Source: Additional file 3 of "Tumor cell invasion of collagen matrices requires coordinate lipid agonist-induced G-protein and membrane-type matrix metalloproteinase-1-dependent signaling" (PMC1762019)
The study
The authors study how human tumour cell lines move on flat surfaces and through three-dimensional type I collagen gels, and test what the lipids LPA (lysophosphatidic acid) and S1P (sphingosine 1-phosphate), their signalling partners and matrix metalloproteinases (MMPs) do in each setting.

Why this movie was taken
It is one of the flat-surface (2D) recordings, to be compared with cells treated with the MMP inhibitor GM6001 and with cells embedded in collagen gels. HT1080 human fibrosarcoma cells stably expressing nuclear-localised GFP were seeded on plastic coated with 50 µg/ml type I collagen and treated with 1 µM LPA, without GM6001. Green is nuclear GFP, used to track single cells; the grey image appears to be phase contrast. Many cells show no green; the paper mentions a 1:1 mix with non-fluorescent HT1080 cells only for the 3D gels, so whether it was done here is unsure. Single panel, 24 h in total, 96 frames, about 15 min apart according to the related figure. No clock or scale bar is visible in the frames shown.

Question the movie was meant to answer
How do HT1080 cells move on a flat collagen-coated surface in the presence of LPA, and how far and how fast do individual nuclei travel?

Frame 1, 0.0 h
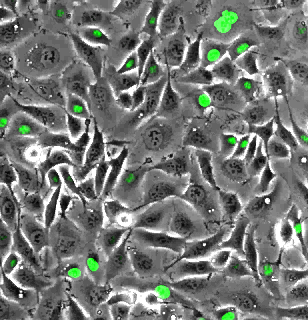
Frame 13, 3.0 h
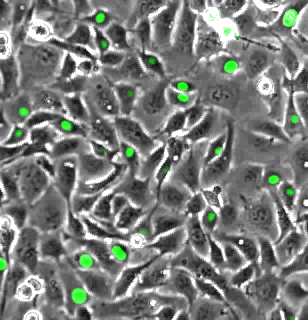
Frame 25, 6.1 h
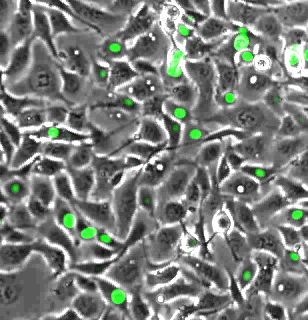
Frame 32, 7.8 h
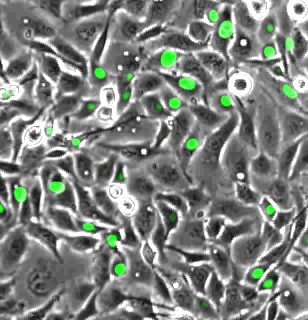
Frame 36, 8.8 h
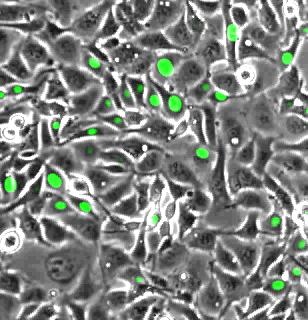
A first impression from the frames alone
A rounded daughter shifts about four nuclear lengths along a retained process within one frame interval. Seen: at 3.0 h the process runs from the bright pair; by 3.3 h a round GFP body lies near where it ended, with a thread stretched back toward the other product. A round cell without a visible lamellipodium covering this distance in 15 min is much faster than typical nuclear steps here. Inference: stored tension in an anchored fibre may pull the daughter as cytokinesis ends, a passive slingshot rather than crawling. That would be a separate, division-driven mode of displacement that nuclear tracking would count as migration.

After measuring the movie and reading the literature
Dividing cancer cell half leaps along its fibre
In one cell, one rounded half of a splitting giant cancer cell shifted about 51 pixels between two frames about 15 minutes apart, nearly straight along a thin leftover fibre to its far end, but it was seen once and the film does not show what force moved it.

The cause of this jump was not tested and, from this film, cannot be. There is no faster imaging, fibre cutting, myosin test or chromosome marker, and of the two dividing cells that clearly kept a long process only one jumped. What follows concerns one event in one cell.

The displacement itself is real. A giant HT1080 cell with a lobed nucleus rounds up by frame 11 while keeping one thin process. In frame 13 it is two touching round bodies. In frame 14 the body on the process side is 51 px away, about 5 px from where the process had ended, with a straight thread running back toward its sister at the top edge. The shift follows the process axis to within a few degrees (measured 1.3, with hand-read end points). Linked nuclear steps have a median of 4.9 px and a 99.5th percentile of 22 px. The linker did not catch this jump itself, so its zero count of equal steps is weak. Labelled neighbours moved 14 px or less, and distant patches up to 15 px in mixed directions, so drift is not the reason. No unaccounted bright GFP cell lay nearby.

Travel along an anchored process by an already rounded body fits pulling better than crawling. But elastic recoil, active contraction and flow into the process look the same at 15-min sampling, so I give strictly passive recoil about 15%.

The timing also needs care. The body stays rounded to about frame 22 and elongates around frames 23-27; a similar body, probably but not provably the sister, makes two large nuclei by frame 27. This suggests fission during an abnormal, long mitosis rather than a normal cytokinesis. Against that, two daughters in S4 also stay rounded for several frames. Five labelled divisions began 12-17 px apart, though one pair later reached 35 px.

No repeat was found in S4 or elsewhere in this movie with a detector that recovers this event, but it misses unlabelled, edge and crowded cells. A second detector, for unlabelled divisions, failed to find even this event and is discarded.

The passages and figures of the paper examined do not mention it. One 51 px jump equals about nine mean steps, so one cell would change little.

The nearest opened paper shows daughters respreading along retraction fibres anchored through mitosis; tension-driven slingshots of interphase cells are also known. What is left as new is one rounded, possibly still mitotic body carried to a fibre's end. It is an unusual single case of a known kind.

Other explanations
(1) Active contraction or flow into the process during the 15 min, not release of stored tension: about 45%. Fits every pixel equally well. 
(2) Crawling or blebbing guided by the process: about 15%. Against: smooth round body, no lamellipod seen, moved back from x 276 to 263 over frames 14-16 while threaded. For: nothing between frames is seen. 
(3) Ordinary respreading along retraction fibres: shares the guidance, but this body stayed rounded about 2 h. 
(4) Push by neighbours or by the furrow alone: about 5%. Five labelled divisions had sisters 11.9-16.6 px apart at first; the frame-13 sister axis is 25 degrees off the displacement. 
(5) Another cell landing there: about 4%. Against: no unaccounted bright GFP cell and the thread points to the sister. A floating cell is not formally excluded. 
(6) Drift or dropped frames: under 3%. Frame difference 48.8 is ordinary (46-59).

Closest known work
Nearest: PMC7614879 (opened by passages). Mitotic cells stay anchored by retraction fibres and daughters respread along them; Ras breaks fibres through contractility. Same: anchored fibre guides a daughter. Left as new: a still-rounded body moved to the fibre end within one 15-min interval without spreading, once. 
PMC6414652 (opened by passages): 'slingshot migration', matrix recoil of 58.7 +/- 21.3 um. Same: sudden translocation ascribed to tension. Differs: interphase cells and deformable matrix; here coated plastic and the cell's own process. 
PMC7619237 (opened by passages): elongated cells keep protrusions through 'isomorphic' mitosis. Same: retained process. Differs: this cell rounds, and the passages describe no jump. 
PMC6721694, PMC9957731 (search openings only): abnormal divisions of polyploid cancer cells; relevant to the mother only.

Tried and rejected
Drift and splice and a different GFP cell: rejected. Repeats: none found by the sudden-appearance detector, within its limits. The GFP division detector gave 177 mostly false events in the main movie; its crops and the round-cell crops were used for viewing only. The round-doublet detector missed this event and was discarded. GFP amounts in halos were not used, because saturated phase hides green. The step linker did not link the jump itself. Ten literature searches; an eleventh was refused.

